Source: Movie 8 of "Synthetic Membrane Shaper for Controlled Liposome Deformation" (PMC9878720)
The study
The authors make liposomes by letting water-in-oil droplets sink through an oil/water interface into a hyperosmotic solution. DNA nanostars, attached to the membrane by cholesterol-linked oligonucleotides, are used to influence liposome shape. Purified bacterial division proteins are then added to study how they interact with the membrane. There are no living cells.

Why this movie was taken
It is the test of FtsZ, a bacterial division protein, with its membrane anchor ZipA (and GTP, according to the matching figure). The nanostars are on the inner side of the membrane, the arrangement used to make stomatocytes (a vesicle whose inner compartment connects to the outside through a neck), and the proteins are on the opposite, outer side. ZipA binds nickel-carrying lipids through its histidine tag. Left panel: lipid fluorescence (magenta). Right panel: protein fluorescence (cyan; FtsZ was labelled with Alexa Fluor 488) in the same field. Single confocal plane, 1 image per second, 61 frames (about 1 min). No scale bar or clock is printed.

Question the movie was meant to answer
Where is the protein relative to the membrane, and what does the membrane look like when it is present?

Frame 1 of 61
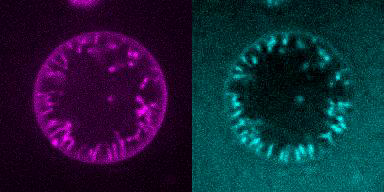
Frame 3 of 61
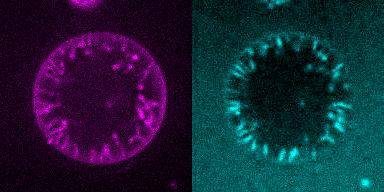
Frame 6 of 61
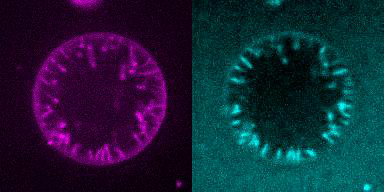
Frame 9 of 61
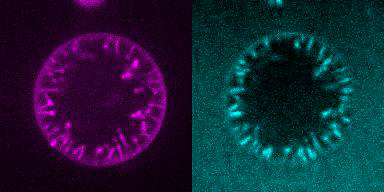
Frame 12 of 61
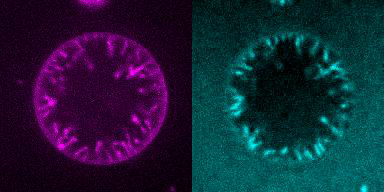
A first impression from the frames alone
Folds lose about a third of their FtsZ signal while the outer contour and solution nearly hold. The earlier notes record a fall of about one third in fold FtsZ with unchanged fold lipid, about 5% loss in solution and a steady ring along the top contour. In the last frames the fold streaks look weaker while the faint ring is still clear. FtsZ filaments normally exchange subunits within tens of seconds, so a loss confined to folds suggests that their protein is poorly resupplied (narrow necks, slow filaments, local GTP shortage) or is leaving. Bleaching is the plain reason for the loss; the compartment difference is the interesting part.

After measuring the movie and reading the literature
Inward folds fade while outer rim holds
Over one minute, in one liposome, the protein glow in the inward folds dropped by about a third while the faint glow on the outer rim and in the surrounding liquid hardly changed, which would fit bleached protein being replaced quickly at the rim but slowly in the folds.

In one liposome with protein outside, dozens of inward folds glow strongly and the contour between them faintly. The first reader said folds lose about a third of their signal while contour and solution nearly hold. After fitting the vesicle in every frame and aligning the panels, I find this is so.

Fold protein falls to 0.71+-0.03 while fold lipid is 1.05+-0.04 and nearby solution 0.97+-0.02; the drop appears in 8 of 8 sectors and exceeds that of the contour ring in 8 of 8. The sectors belong to one vesicle. The ring's own change depends on the baseline: 0.84 above outside, 1.02 above the mean of both sides, 1.14 above inside. An injected 35% ring loss is recovered. At the top the ring exceeds the solution step, and lipid specks bleed little into the protein channel, so blur and bleed-through do not explain it.

The cause is untested. No FRAP of the protein, light-dose series or protein-free control exists. The reading I favour, at about 60%, is bleaching everywhere with quick refreshment at the contour and slow refreshment in folds. Protein leaving the folds (about 20%) is the main rival.

The contrast does not repeat in the one other testable movie. In Movie 9 the protein is sealed in a dumbbell, and the contours fall about 80%, like the lumen (-78%), while the neck falls 45%. Unequal exchange with a small pool would produce that reversal, but I reasoned this after seeing it, and clipping, a moving neck near display maximum and unknown light settings weaken it. Other results do not help the reading: in two sectors fold lipid falls as well (0.82, 0.73), in another the ring falls almost as much as the fold with one baseline, and decay rate does not follow solution brightness.

The stated mechanism needs correcting. Table S5 lists ZipA-Cy5 and FtsZ without a dye, and neither GTP nor MgCl2, in the outer solution; the Figure 5 panels say ZipA. Methods still describe FtsZ-Alexa 488 and the legend names GTP. FtsZ turnover and GTP shortage therefore cannot be inferred. Loss without a steady depth gradient does not favour narrow necks.

The paper reports enrichment, and I found no protein kinetics in what I read. The nearest opened work shows inward cones from FtsZ with ZipA, without this comparison in the passages read. What remains is a modest single-vesicle lead: fading that differs between folds and contour. FRAP of a fold and a contour patch at two light doses, labelling each protein in turn, would decide it.

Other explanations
1. Protein leaves the folds (unbinding, disassembly) with little bleaching: about 20%. For: no light-dose test exists; deepest fold lipid falls 15%. Against: fold lipid overall is unchanged (1.05) while protein falls to 0.71.
2. Focus drift, or folds shortening or leaving the plane, as main cause: about 10%. For: radius -2.5%, vesicle drifts, fold lipid falls in sectors 0 and 225. Against: contour lipid contrast 71 to 74, and folds fade where fold lipid rises (sectors 45, 90, 135).
3. Contour contrast is a baseline, blur or bleed-through artefact: about 10%. For: result moves from -16% to +14% with baseline; two sectors have almost no ring over outside. Against: top-sector ring exceeds the solution step, specks show little bleed-through, injected loss recovered.
4. The first reader's narrow necks limiting free diffusion: a sub-case of unequal resupply, not decided. Loss of 28, 30, 44, 29% from shallow to deep shows no steady gradient.

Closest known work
Nearest opened: PMC8175707 (passages). FtsZ-YFP-mts, or wild-type FtsZ-Alexa 488 with unlabelled sZipA, outside giant vesicles makes inward cones, and protein enters pulled tubes from the vesicle surface. Same proteins and side. What is left as new: the unequal fading of folds and contour in one vesicle; no such comparison in the passages read.
PMC9878720 (source, opened): same movie, static enrichment only.
PMC6016244 (passages; abstract): sZipA on Ni-NTA lipid monolayers; abstract says FtsZ dynamics largely vanish when ZipA tethers at high density, but the paper itself finds dynamic rings at lower density. No bleaching passages found.
PMC4634128 and PMC9750143: opened, searched for FRAP terms, no match. PMC4956757 (I-BAR inward tubes) and PMC4625048 (His6-eGFP on Ni-NTA vesicles): search summaries only.
Slow FRAP recovery of BAR-type coats on tubes is recalled, not checked.

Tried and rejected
Saturation and repeated frames: none. Channel offset: real, corrected. Bleed-through as the whole ring: too small. Depth gradient of loss: not clear. Light-driven loss by sector: rates not ordered by solution brightness, which does not support simple bleaching by an uneven beam, although brightness may not map the beam. Central fold tips: ratio mostly 0.76-0.86 in frames 20-29 (one 0.50) and 0.29-0.68 in frames 50-61, but object identity changes. First Movie 9 segmentation failed, replaced by circle fits.

